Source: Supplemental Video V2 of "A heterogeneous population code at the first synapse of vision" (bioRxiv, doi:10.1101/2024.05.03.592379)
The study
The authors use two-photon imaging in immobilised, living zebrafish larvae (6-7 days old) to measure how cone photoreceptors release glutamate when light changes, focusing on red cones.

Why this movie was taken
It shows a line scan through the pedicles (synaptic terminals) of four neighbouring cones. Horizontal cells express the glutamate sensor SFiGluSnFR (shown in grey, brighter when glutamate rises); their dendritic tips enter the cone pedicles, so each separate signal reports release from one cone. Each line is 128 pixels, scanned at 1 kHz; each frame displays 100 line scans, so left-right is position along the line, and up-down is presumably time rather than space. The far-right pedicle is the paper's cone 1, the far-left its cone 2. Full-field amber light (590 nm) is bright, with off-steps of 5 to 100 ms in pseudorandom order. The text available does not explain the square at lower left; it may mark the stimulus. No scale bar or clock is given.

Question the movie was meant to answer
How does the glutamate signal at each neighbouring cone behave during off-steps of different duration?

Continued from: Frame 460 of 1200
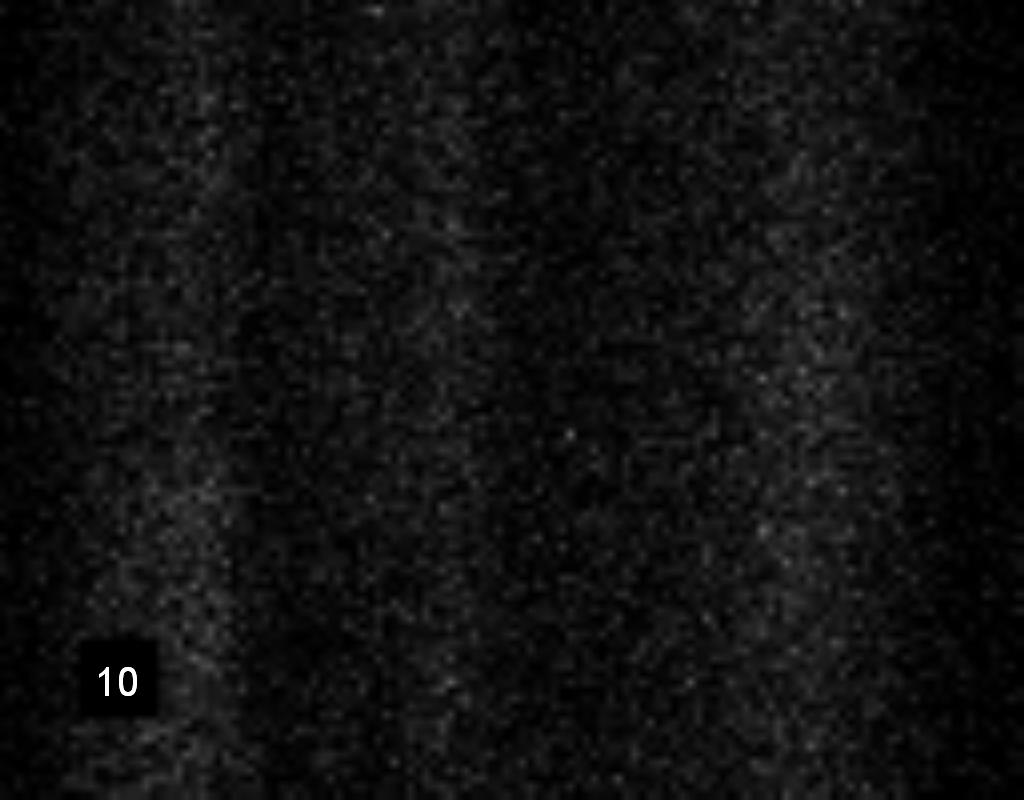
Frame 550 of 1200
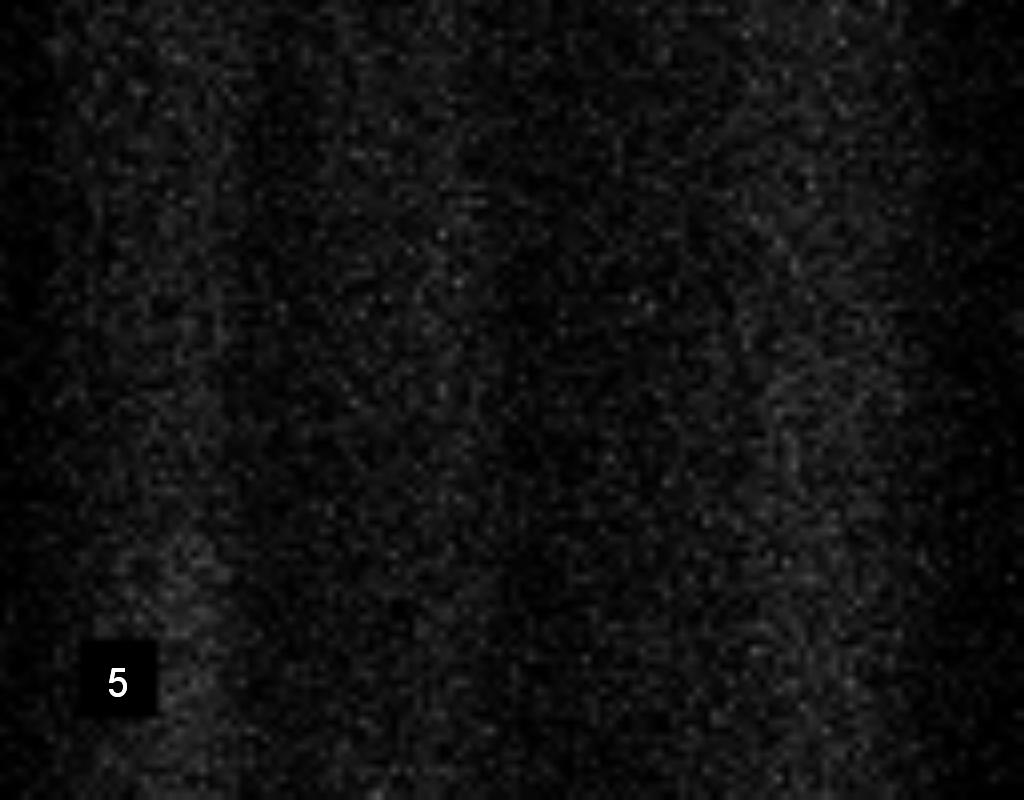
Cone 2 appears to release a small burst of glutamate that 5 ms of darkness probably did not trigger. SFiGluSnFR at its pedicle brightens modestly from about line 67, while the other three cones stay at their suppressed baselines. Dark-evoked release from cone 2 starts near line 40, and it stayed silent in recent 18 ms steps, so a brief calcium-channel opening that fuses a few vesicles by chance fits better. Its small events keep no fixed time: another 5 ms block had one near line 22, and light-on blocks have them near lines 37 and 55. That scatter, and their presence under steady light, gives little support to a delayed influence of the dark step, such as horizontal cell feedback.

The recruitment order is largely unchanged. At 18 ms, cone 1 leads both middle cones by about 3–6 ms; at 30 ms, cone 2 joins about 14 ms after cone 1, at nearly the same line as in the 100 ms step. Cone 2's threshold for a strong jump therefore now lies between 18 and 30 ms. Its initial jump at 30 ms is nearly as large as at 100 ms, again suggesting that longer darkness mainly sustains release.

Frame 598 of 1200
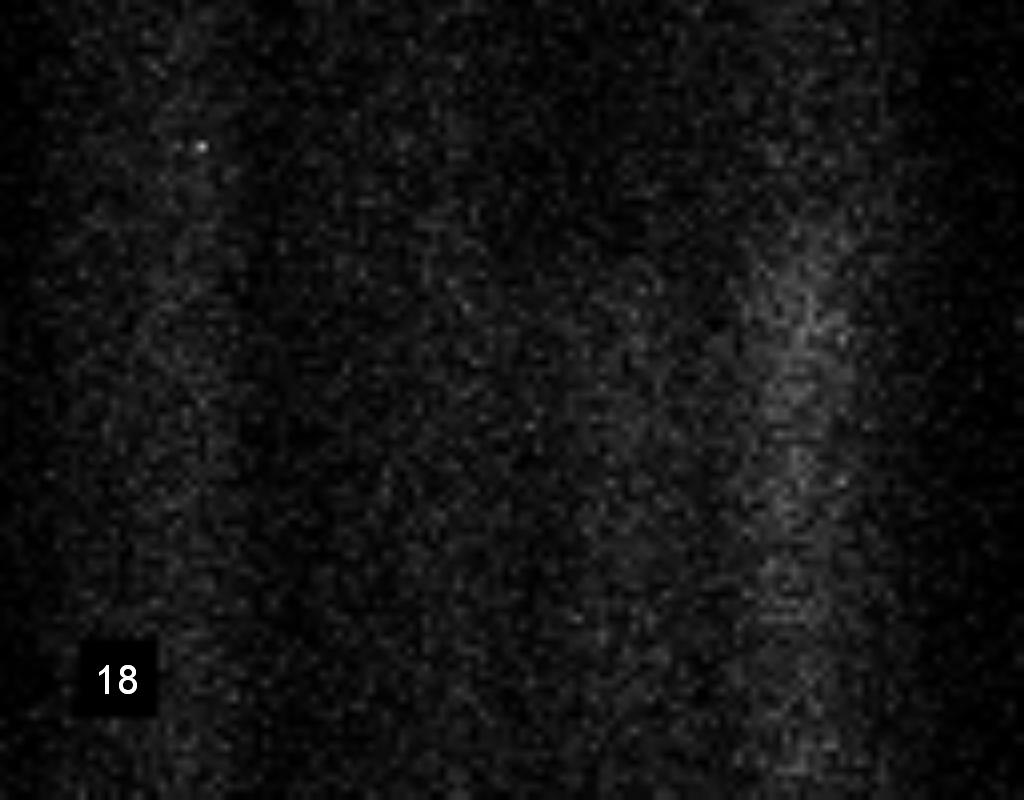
The two middle cones now separate near threshold, so this 18 ms step triggers release from only part of the group. Cone 1 rises near line 28 and its middle neighbour about 5 ms later, weakly, while cone 2 and the middle cone beside it show no clear jump. That last cone also gave little with 16 ms, but joined with 20 ms. My note that 16 ms recruits both middle cones was therefore too firm.

The neighbour of cone 1 responded more strongly to 16 ms than to 18 ms, so duration alone does not decide the outcome. Recent history may matter. This 18 ms step came directly after a 100 ms step, and the 20 ms step that followed another 100 ms step drew only about half the usual release from both middle cones, while cone 1 was hardly reduced. Fewer vesicles left ready at the ribbons could explain this, as could a change in light adaptation; random calcium-channel opening may add to it. The 100 ms steps themselves recruited all four, with cone 2 last, about 13 ms after cone 1, yet strongest.

In the 20 ms step, cone 2 brightened modestly near line 18, before even cone 1. An event this early fits spontaneous release rather than a delayed network influence.

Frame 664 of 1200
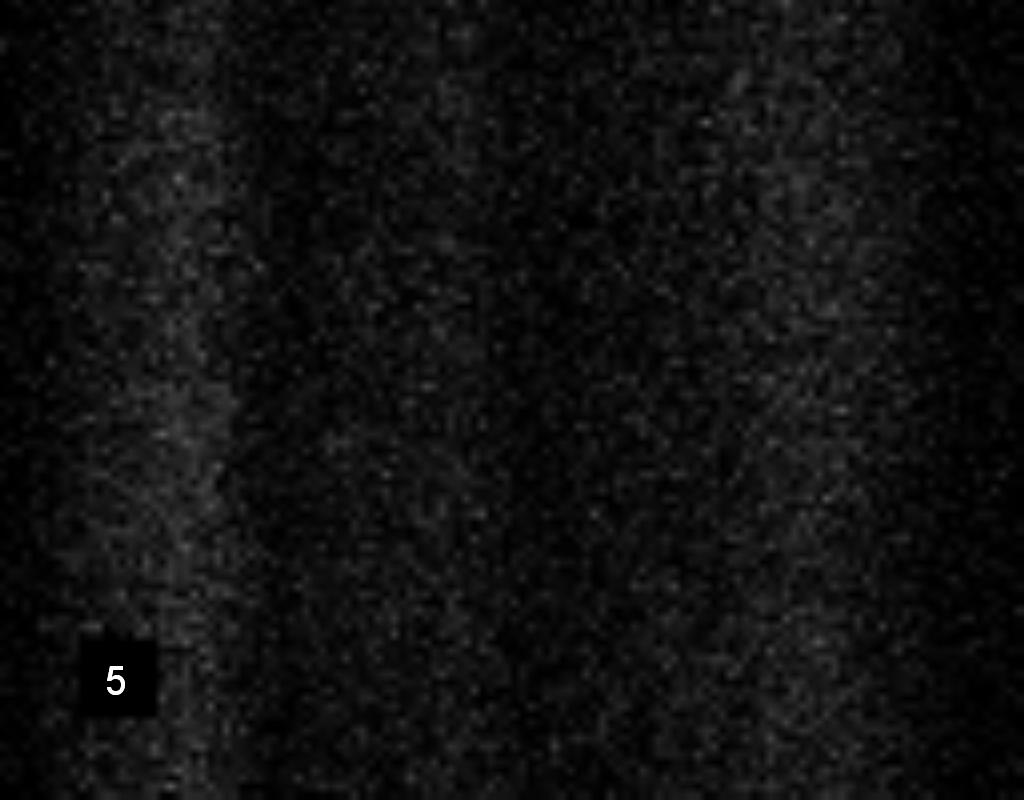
The cones now need even less darkness to release, while cone 2 fires mostly on its own schedule. With 16 ms and then 14 ms of darkness, cone 1 and both middle cones jump within about 3 ms of each other, and cone 2 stays silent. Steps of 12 ms raise cone 1 clearly and its neighbour partly; with 10 ms, only cone 1 rises, weakly and gradually. The middle cone beside cone 2 failed at 18 ms but fires strongly here, so trial-to-trial variation in calcium-channel opening or ribbon vesicle supply probably matters near threshold.

Cone 2 gave its clearest spontaneous release under steady light. In the light-on block shown after a 12 ms step (frame 635), SFiGluSnFR jumps at its pedicle alone, well down the block, by about as much as in the late, abrupt burst during the 12 ms block itself. In the present 5 ms step, it rises only slightly near line 12 and again near line 47, with no clear jump at the other pedicles. These last rises are near the noise. The first precedes even cone 1's usual dark-evoked onset, so dark is an unlikely cause. The separate steps could be multivesicular bursts, though I cannot count vesicles.

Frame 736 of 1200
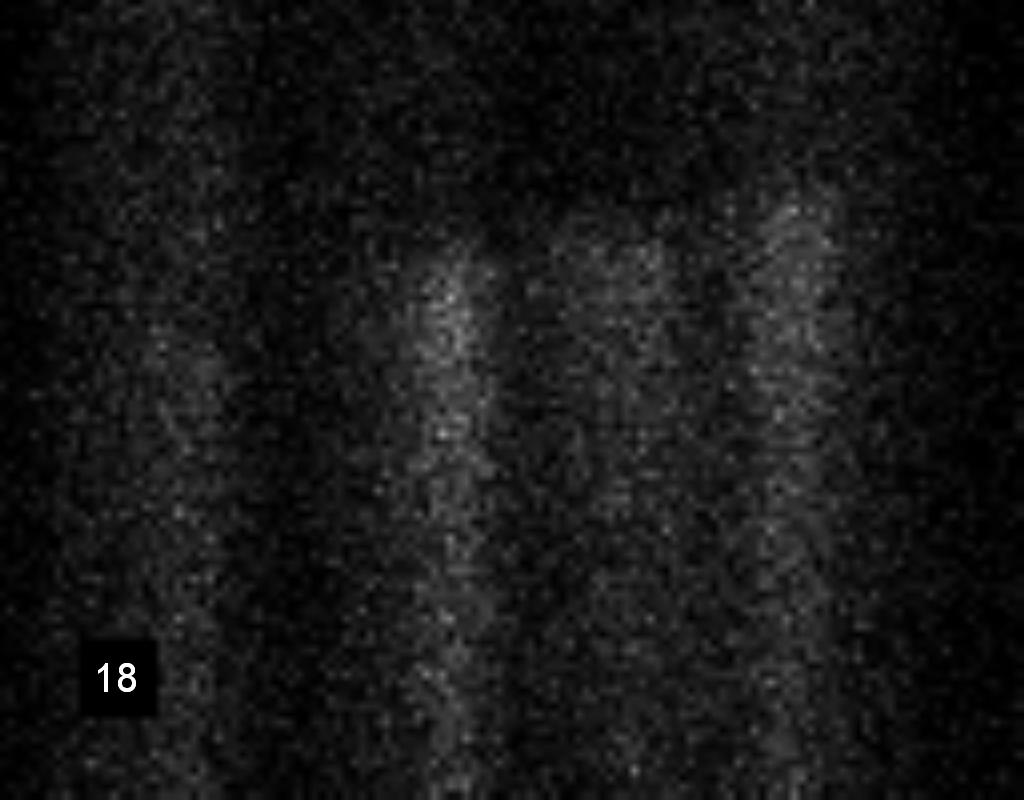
The cones are working close to threshold again, and this 18 ms step releases glutamate strongly from three of them but only weakly from cone 2. Cone 1 leads near line 24, its middle neighbour follows about 3–5 ms later, and the middle cone beside cone 2 about 8 ms later. That last cone had failed at 18 ms before, yet here its jump is among the strongest, so starting later does not mean releasing less. After 40 ms of darkness it started within about 3 ms of cone 1. Its delay therefore varies, perhaps because calcium channels open with more jitter when drive is marginal.

Cone 2 can answer 18 ms of darkness. Earlier in this interval (frame 673) an 18 ms step made it jump near line 36, at its usual dark-evoked time and by about half of its 40 ms response; an identical step next gave little, and here it brightens modestly near line 43. Small but dark-timed bursts are therefore probably part of its response near threshold, although single weak ones could still be spontaneous. Cone 2 also brightened late in a light-on block. The two recent 5 ms steps drove no shared response, and after 40 ms cone 2 released far more, supporting its higher threshold.

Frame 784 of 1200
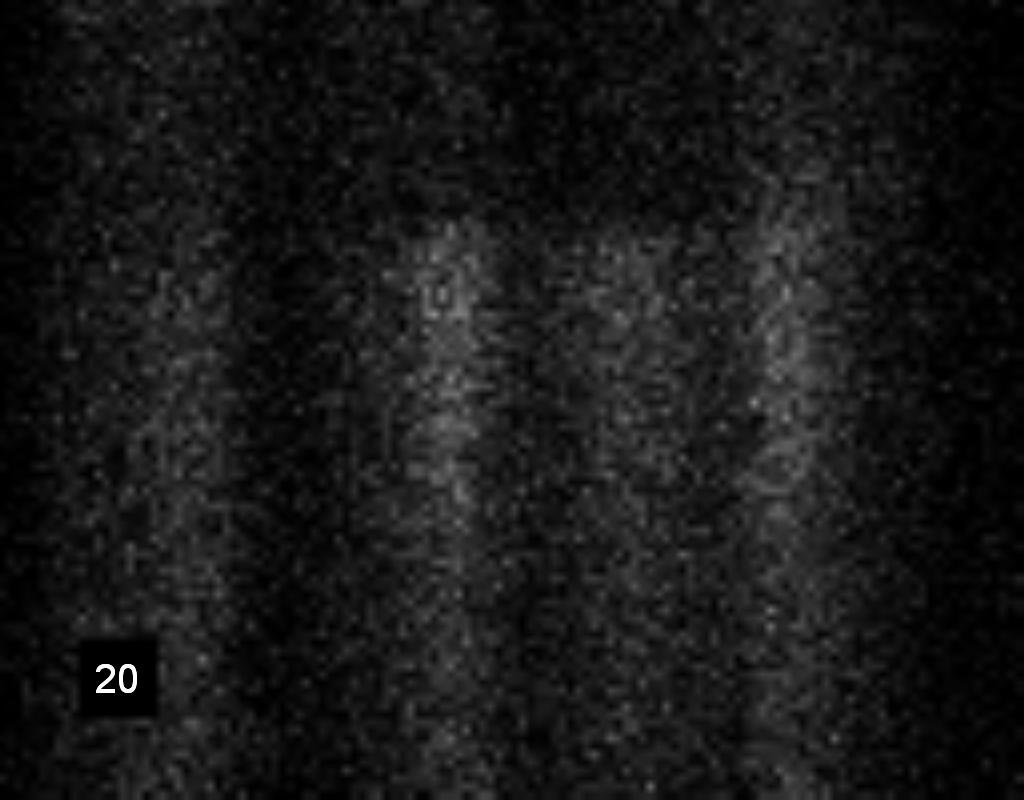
Cone 2 moves from weak to strong release between about 18 and 30 ms of darkness, while its neighbours are already fully engaged. After 30 ms, SFiGluSnFR at cone 2 jumps near line 36, about 11 ms after cone 1, and becomes the strongest signal of the four. In this 20 ms step the same pedicle brightens only modestly, although cone 1 and both middle cones start within about 5 ms of each other; an 18 ms step (frame 741) raised it slightly more, again close to its dark-evoked time. These repeated small rises near threshold support weak, dark-evoked release from cone 2. A few poorly synchronised vesicle fusions would fit, with slightly longer depolarisation then opening enough calcium channels to synchronise many.

The 10 ms steps gave different results: cone 1 rose clearly in one (frame 753), though several milliseconds late, showed no clear jump in the next, and brightened near line 25 in the last. Chance in channel opening or vesicle fusion probably decides such marginal trials. Weak drive lowers the likelihood and size of cone 1's release and sometimes delays it.

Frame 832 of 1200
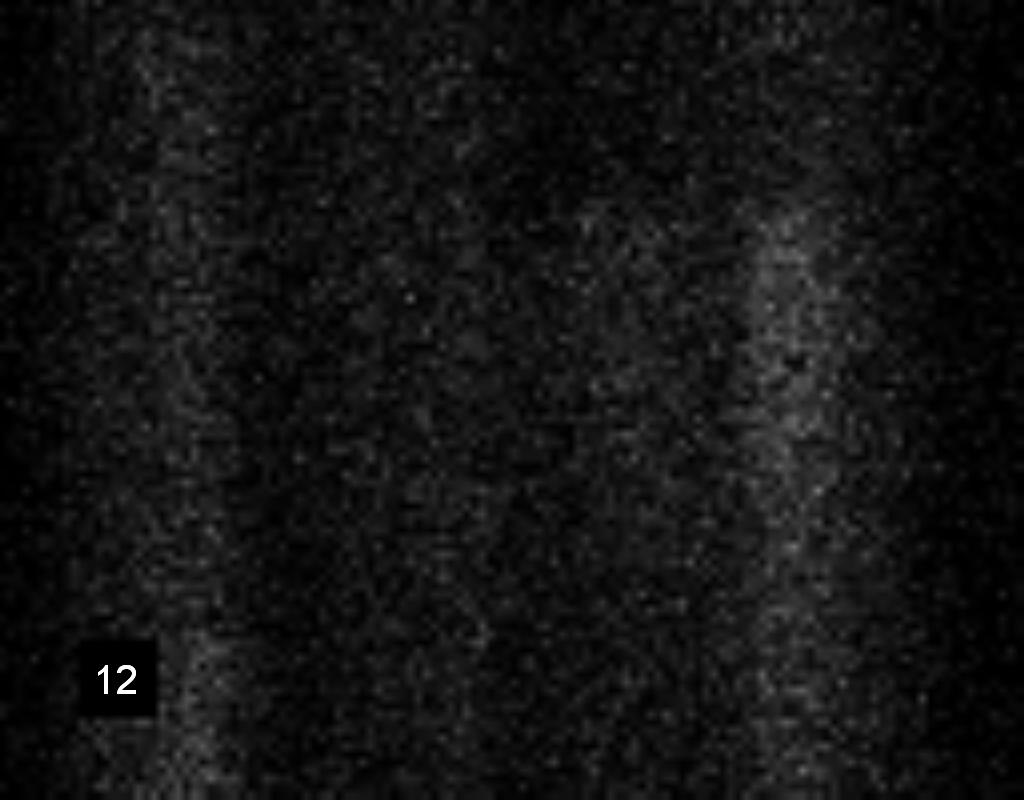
Cone 1 turns just 12 ms of darkness into a clear burst of release that its neighbours share only partly. SFiGluSnFR at its pedicle jumps near line 26 and fades over tens of milliseconds. The adjacent middle cone rises at about the same line by less than half of its full jump, and the one beside cone 2 shows no clear jump. Recruitment still follows duration: 10 ms raises cone 1 weakly, 16 ms adds both middle cones, and 30 ms brings in cone 2, about 14 ms after cone 1 and strongest. My earlier statement that 12 ms recruits none described one trial, not a limit. Cone 1 probably reaches its calcium-channel threshold with the least depolarisation.

Cone 2 brightens modestly near line 79, about 40 lines after its start with 30 ms of darkness, so spontaneous release fits better than a direct response. The middle cone beside it also brightened early in a light-on block, so spontaneous release is probably not confined to cone 2.

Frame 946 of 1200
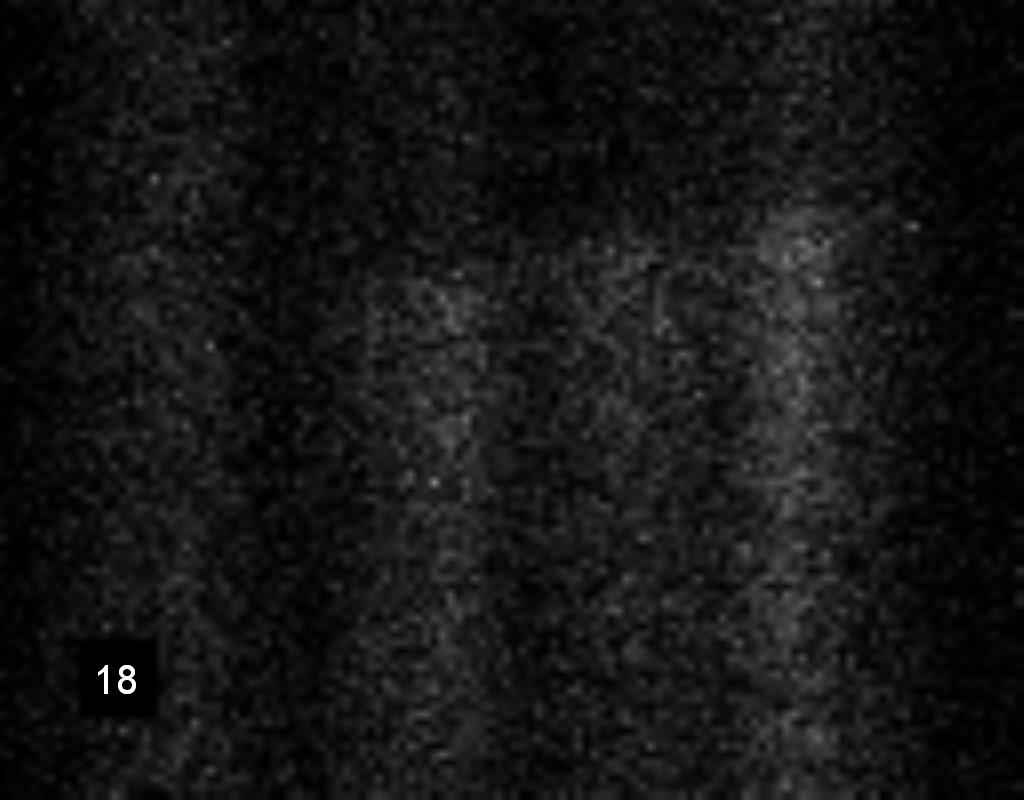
Cone 2 now responds over a broad range near threshold, while its neighbours already release in strong bursts. Steps of 20 ms three times made it jump near lines 33–37 by a third to a half of its full release, and most 30 ms steps drove it strongly. Yet one 30 ms step (frame 933) gave only a modest rise, about 17 ms after cone 1; it came directly after a 100 ms step, so fewer ready vesicles or altered adaptation may have weakened it. With 40 ms cone 2 then jumped sharply about 11 ms after cone 1 and became the strongest signal of the four, and after 50 ms it was similarly large. Marginal drive can therefore delay as well as weaken its release, so my claims of a stable lag and a nearly full-sized response at 30 ms were too firm. A depolarisation that barely reaches calcium-channel threshold, with poorly synchronised vesicle fusion, could explain both changes.

This 18 ms step raises cone 1 near line 26, its neighbour about 3–4 ms later and the next cone about 8 ms later, with no clear jump at cone 2. The sequence follows position, but one line takes 1 ms, so scanning cannot cause it. Spread through cone coupling is possible, although the middle cones' variable order favours individual thresholds.

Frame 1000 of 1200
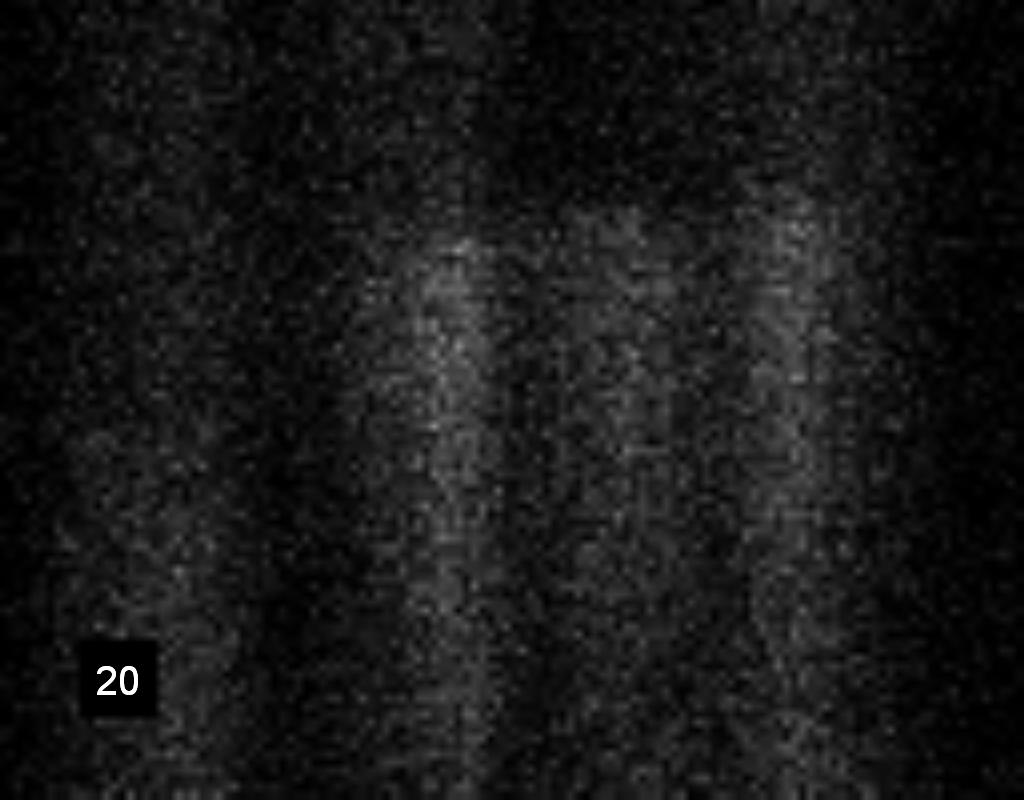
The cone beside cone 2 is working near its threshold, so a little more darkness greatly raises its release. After 14 ms, SFiGluSnFR at its pedicle rises by about a quarter of its full jump while cone 1 clearly brightens; after 16 ms it jumps abruptly, and with 16 ms and this 20 ms step it matches or exceeds cone 1. Such steepness fits calcium channels near threshold synchronising vesicle fusion, though single trials vary: one 14 ms step and one 12 ms step gave it similar partial rises. Cone 1's neighbour now answers even 12 ms with much of its full jump.

The first three cones start near lines 25, 27 and 30 here, but within about 4 ms of one another in an intervening 18 ms step, where cone 1's neighbour starts at least as early as cone 1. After 14 and 16 ms all three start almost together. This further weakens spread from cone 1 as the cause of the sequence.

Cone 2 does not respond clearly to 14, 16 or 18 ms but brightens modestly here from about line 55–63, some 30 ms or more after cone 1. That is late even for its marginal responses, so spontaneous release is likely, though a delayed, weak dark response remains possible.

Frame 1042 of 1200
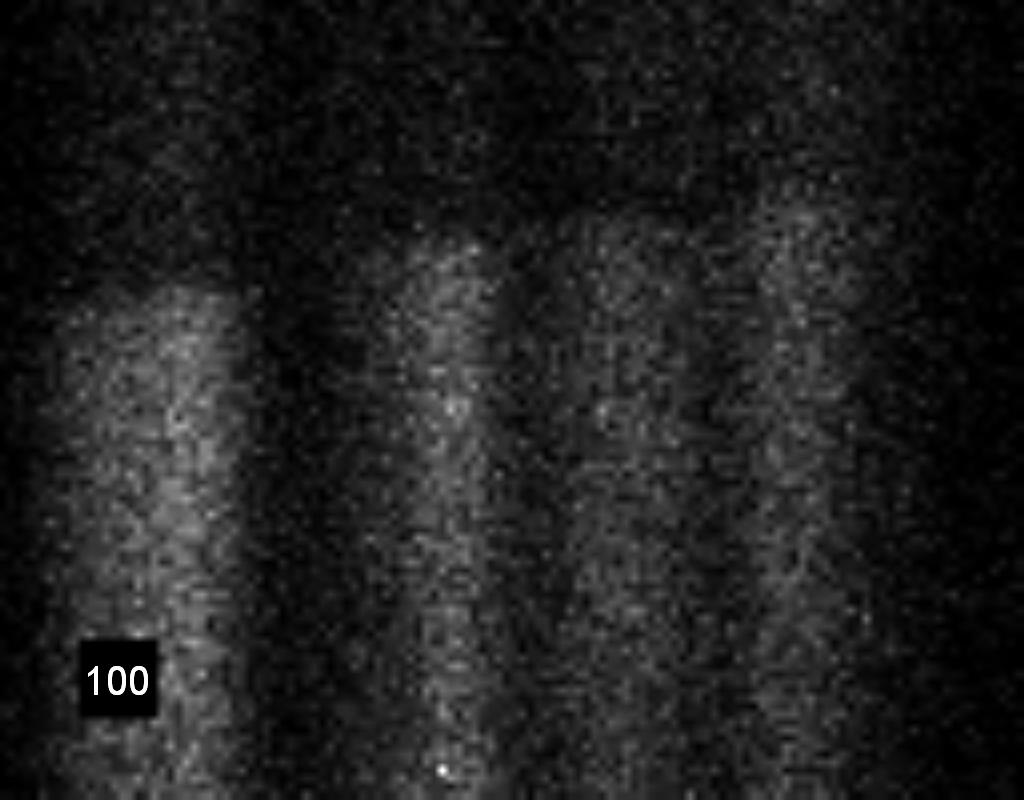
The cones now divide the range of darkness between them: cone 1 nearly reaches its full release with brief steps, while cone 2 reserves its strong release for longer ones. SFiGluSnFR at cone 1 peaks about as brightly after 16 ms as in this 100 ms step, and all four recent 10 ms steps drive it to half or more of that, so cone 1 has become markedly more responsive than earlier in the movie. Cone 2 shows no strong dark-locked jump at 10 or 16 ms, yet becomes the strongest of the four after 50 and 100 ms. The vesicles ready at cone 1's ribbons may be released early, so further darkness adds little; cone 2 may hold a larger pool behind a higher calcium-channel threshold. Sensor saturation could also cap cone 1.

Cone 2 starts near line 37 here, about 12 ms after cone 1, and about 13 ms after it in the 50 ms step just before, so strong drive gives a fairly reproducible lag.

After 16 ms, cone 2 brightens modestly near line 70, far later than its dark-evoked onset, which fits spontaneous release.

